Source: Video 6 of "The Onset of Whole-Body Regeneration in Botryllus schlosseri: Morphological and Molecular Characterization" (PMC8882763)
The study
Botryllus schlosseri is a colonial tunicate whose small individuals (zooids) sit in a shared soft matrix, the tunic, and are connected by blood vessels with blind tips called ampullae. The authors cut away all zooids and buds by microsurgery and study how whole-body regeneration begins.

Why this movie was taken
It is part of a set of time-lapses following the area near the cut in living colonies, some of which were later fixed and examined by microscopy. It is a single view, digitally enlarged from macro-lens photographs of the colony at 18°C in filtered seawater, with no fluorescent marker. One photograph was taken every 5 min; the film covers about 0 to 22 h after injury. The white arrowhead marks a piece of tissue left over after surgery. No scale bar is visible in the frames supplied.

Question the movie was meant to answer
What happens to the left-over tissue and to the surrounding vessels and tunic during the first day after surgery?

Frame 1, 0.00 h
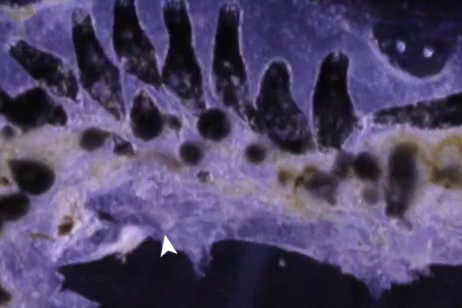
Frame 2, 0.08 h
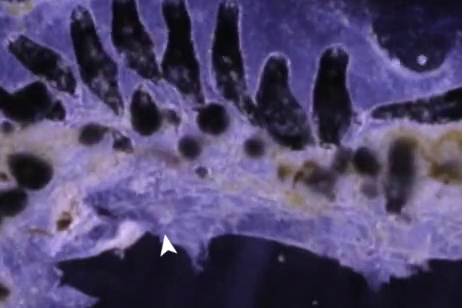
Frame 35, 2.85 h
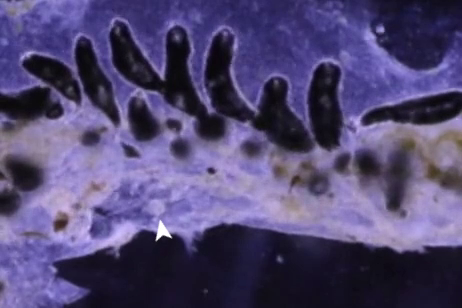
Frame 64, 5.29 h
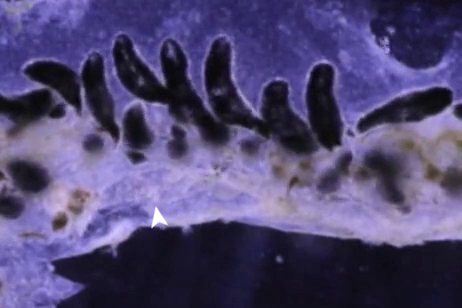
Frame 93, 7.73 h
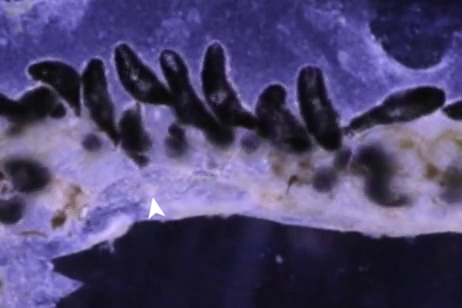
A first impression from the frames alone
A second strand of tissue travels quickly sideways and docks beside a remnant. Seen: between about 1.2 and 2.85 h a diffuse brownish strand leaves its site, shortens and arrives as a compact clump beside the orange-brown remnant. Its displacement is large for this time and mainly along the wound, whereas ampullar tips and cut edge move mostly toward each other. So general compaction does not readily explain it. Inference: recoil of a torn, tethered strand, contraction of a muscle or epithelial remnant, or pigment cells pushed along a collapsing vessel. It may be a second piece of left-over tissue with a different fate from the marked one.

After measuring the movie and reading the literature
Left-over brown tissue slides and clumps
In one film of a sea-squirt colony whose animals had been cut out, a faint brown strand and a tan patch ahead of it slid along the wound, met, and ended as a small clump beside another scrap of pigmented tissue within about three hours, while most of the nearby tunic hardly moved.

One event in one movie is reported here. What the tissue is and what drives it are untested.

After surgery a brown strand lies below the vessel bases, between two dark vessel profiles, with a tan patch further left. Over three hours the strand slides left, meets the patch and thins, and a granular orange-brown clump forms beside the pigmented remnant. The first reader was right about movement along the wound, but not about one strand making the whole journey. The patch is present by frame 11 and moves only about 21 px from frame 15 to 35; the distance from right strand to final clump is about 63 px.

Most neighbouring tunic stays: median sideways shift is 17 px in the strand band and about 1 px above, below and at the remnant. Tunic touching the material moves 10-15 px with it. Camera drift is negligible.

My first motion control failed. After removing stationary structures, the leftward track scored -1.85 SD against -1.03 for the best of 13 controls. At the crossing it is only -0.61, and the brown total is not constant, so two objects, one fading, remain possible (20%).

Movement is slow before frame 15, fastest around frames 18-32, then slows. This disfavours simple recoil from the cut, but a tether failing later is not excluded.

I favour a torn, pigmented zooid remnant shortening and compacting (45%), because zooids here are orange-brown and residues of mantle and muscle may remain. A severed vessel emptying is next (25%). In S7 and S9, 2 of 5 movies opened, brown left-overs shorten or draw together, but the S7 mask also shrinks from 357 to 89 px and one S9 piece breaks up, so fading and loss contribute. The long travel and docking is seen in 0 of 5.

The source paper describes left-overs moving to vessels; its model says reshaping on the way is unknown. Figure 2A contains the clump, unmarked, in a panel labelled 0 hpi that looks like 2.4-2.9 h of the movie. PMC8675491 reports missed unpigmented buds migrating in the first hours. What is left as new is one pigmented left-over moving along the wound to another, with no sign of bud formation: a minor case of a known kind. Fixing at 1-3 h for actin, muscle and vessel epithelium would decide.

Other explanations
1. Severed blood-filled vessel emptying or retracting leftward (about 25%). For: spans two vessel profiles at the start; faint line left behind; clotting of cut vessels and a roughly 24 h regression and re-extension are known. Against: end product is orange and granular, not a dark vessel. The residual line is weak evidence: colour edges near x=144 and 160 coincide with 16-px video blocks.
2. Two separate objects, one fading or defocusing, the other drifting about 20 px and becoming clearer (about 20%). For: patch pre-exists; strand fades in f21-29; contrast weak at the crossing. Against: colour link visible f20-28; moving track beats all 13 controls, though that does not prove one object.
3. Pigment cells or phagocytes with debris (about 7%): not resolvable; brown pigment cells do lie scattered around vessels in Supplementary Figure 5A.
4. Drift or general tunic compaction as sole cause (under 5%). Against: checks. Local dragging is real.

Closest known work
PMC8675491 (EvoDevo 2021; opened in passages), nearest outside the source: missed buds, small and unpigmented, migrate through the tunic in the initial hours after surgery and join vessels; cut vessels clot and regress. Same species, surgery and time. Differs: pigmented material, movement along the wound, ends beside another remnant.
PMC8882763 (source, opened in passages): same colony; left-overs move to vessels. Differs in the same way.
PMC10649753 (abstract only): active contraction of Halocynthia tunic. PMC4173039 (abstract only): Botryllus vessel regrowth.
Left as new: one pigmented left-over (tissue unproven) moving along the wound to another.

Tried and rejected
Camera drift: rejected. General compaction as sole cause: rejected. First path control: failed because stationary dark vessels scored better; rerun with stationary structure removed, it discriminates, except weakly at the crossing. Brown-mass conservation as proof of one object: rejected, noisy. Stationary right edge of the colour strand: not used, coincides with a video block edge.

